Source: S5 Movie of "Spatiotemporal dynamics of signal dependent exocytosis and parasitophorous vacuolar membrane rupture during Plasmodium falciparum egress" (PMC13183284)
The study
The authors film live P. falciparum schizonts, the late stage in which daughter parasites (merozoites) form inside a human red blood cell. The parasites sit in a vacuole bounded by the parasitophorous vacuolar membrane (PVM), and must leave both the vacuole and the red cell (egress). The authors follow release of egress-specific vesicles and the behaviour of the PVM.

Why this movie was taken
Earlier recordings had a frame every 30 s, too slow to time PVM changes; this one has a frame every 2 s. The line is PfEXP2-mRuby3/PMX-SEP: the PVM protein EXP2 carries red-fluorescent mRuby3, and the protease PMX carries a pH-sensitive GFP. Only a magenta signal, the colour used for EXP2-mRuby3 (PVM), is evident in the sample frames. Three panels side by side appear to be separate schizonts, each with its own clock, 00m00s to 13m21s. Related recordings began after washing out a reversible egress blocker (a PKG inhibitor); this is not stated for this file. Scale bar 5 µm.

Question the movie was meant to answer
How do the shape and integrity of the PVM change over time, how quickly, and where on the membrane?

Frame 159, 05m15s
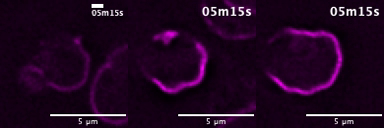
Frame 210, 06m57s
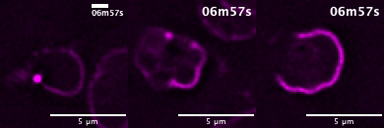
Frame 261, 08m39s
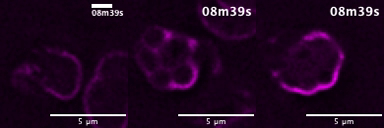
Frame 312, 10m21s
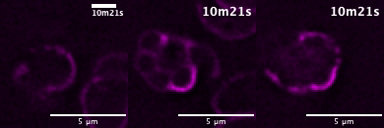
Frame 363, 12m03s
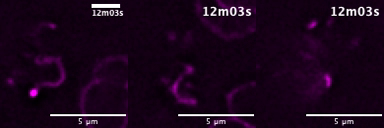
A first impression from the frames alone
The outer EXP2 crescent may be a lifted PVM flap rather than red cell membrane. Frames: as the PVM stretch between the knob and the bright cup dims (frames 207-230), a weak crescent becomes clear outside it. It seems to arise near the knob and ends bluntly on the other side instead of encircling the cell (close-ups of frames 230-333). It vanishes with the merozoite outlines. The notes favour red cell surface. Inference: the timing and apparent attachment also fit the missing PVM stretch peeling off the merozoites toward the red cell membrane. If it is red cell membrane, EXP2 label has reached it after vacuole rupture, which would be unexpected too. Either reading matters for where the PVM goes.

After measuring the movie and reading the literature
Faint vacuole label near red cell edge
In one of three malaria-infected cells in this movie, after the parasite's vacuole bursts, a faint arc of its membrane label builds up in place outside a vacuole wall that is still there, so the arc is probably not that wall peeling off; two cells in other movies hint that it lies at the red cell edge.

The decisive test, a red cell membrane marker with z-stacks, does not exist for these cells, so what membrane the crescent lies on is inferred. What can be tested is whether it behaves like a flap peeling off the vacuole membrane (PVM), and it does not.

In one of three schizonts here, a weak EXP2 crescent climbs out of noise at about frame 153 and reaches half its height at frame 183. The PVM stretch beneath it fades slowly in parallel but falls below half only near frame 217. The two coexist for more than 50 frames, about 1.5 µm apart, and kymographs show the crescent strengthening in place, not moving outward. Its middle brightens first; the end by the knob comes last and stays weakest. The dark gap and blunt end are less trustworthy, because the image undershoots background beside bright membrane even before rupture.

The merozoite outlines gain label over the same minutes, though which starts first depends on the method, and all vanish together at egress. S3 has a transmitted-light channel. In its top schizont a similar crescent lies outside a continuous, bright PVM, and its radial peak is within 0-3 pixels of the red cell's bright rim in three of five profiled frames; the other two do not match. In the third schizont of S4 a faint line follows the edge of the red cell lobe opposite the vacuole's mouth, by eye. Against this, weak outer peaks in S4 are already present at frames 70-85, when the PVM looks closed. S2 was unreadable. Altogether three of ten schizonts show the crescent clearly; two others in S3 were not scored at high brightness.

I favour label on or against the red cell membrane, at about 55%. A PVM sheet from another plane lying under that membrane, about 27%, is not excluded. How label would get there (fusion, contact, adhering fragments) is untested.

The text read and Fig 4, which shows this experiment, do not describe the crescent. S3 Fig, Fig 3 and the imaging Methods were not opened before calls ran out. The nearest paper opened describes a single breach and progressive dismantling of EXP2-labelled PVM; a lasting arc outside a PVM still in place is what would be new. The earlier Glushakova EXP2 study was not readable, so novelty is provisional. A membrane dye with fast z-stacks, or bleaching the remaining PVM and watching the crescent, would decide.

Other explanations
1. Peeled flap of the stretch beneath (first reader's idea), about 10%. For: late approach to the right-hand knob; parallel fading of the stretch. Against: coexistence for 50 or more frames, no outward motion, knob end brightens last; in S3 it sits outside a continuous bright PVM.
2. PVM sheet or fragment from another plane, under the red cell membrane, about 27%. For: single focal plane; brightest at its far tip; double line at egress in S4 panel 2, frame 212; patchiness and rarity (3 of 10). Against: gradual in-place ramp; recurrence near the DIC cell edge. Not excluded.
3. Merozoite pushed into the red cell cytosol, about 5%. For: gap roughly merozoite-sized. Against: fitted radius 24 px (1.6 µm), no closed ring.
4. Noise, ringing or bleed, about 3%. For: undershoot shows processing near bright membranes. Against: ringing seen is a dark band; crescent far above values before and after.

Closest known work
Nearest opened: PMC11731718 (matching passages): live EXP2-mNeonGreen egress, single breach, then PVM 'progressively dismantled'. Same: marker type, stage, sequence. Left as new: a lasting EXP2 arc outside a still-present PVM, near the red cell edge.
PMC13183284 (source, opened): same cells; PVM rupture only.
PMC10325081 (matching passages): LCAT in PVM rupture and red cell poration; no EXP2 redistribution in passages read.
PMC5824807 (not opened; abstract): P. berghei gametocyte egress, sequential rupture and vesiculation; different stage.
Glushakova et al. 2018, EXP2-mNeonGreen (cited in review), is the likeliest prior report; search did not return it, and a guessed id was not in the collection. Unread.

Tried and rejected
Peeled flap: disfavoured on timing, order of brightening and lack of outward motion. Merozoite ring: radius too large. Ringing: opposite sign. S4 automatic radial peaks: many weak peaks, some before rupture, and a background box contaminated by scale bar or neighbour, so S4 rests on eye only. Order of crescent and merozoite outline: method-dependent, dropped. S2: unreadable. Main panels 1 and 3: no separate crescent; panel 1 has a faint outline of the cell contents.

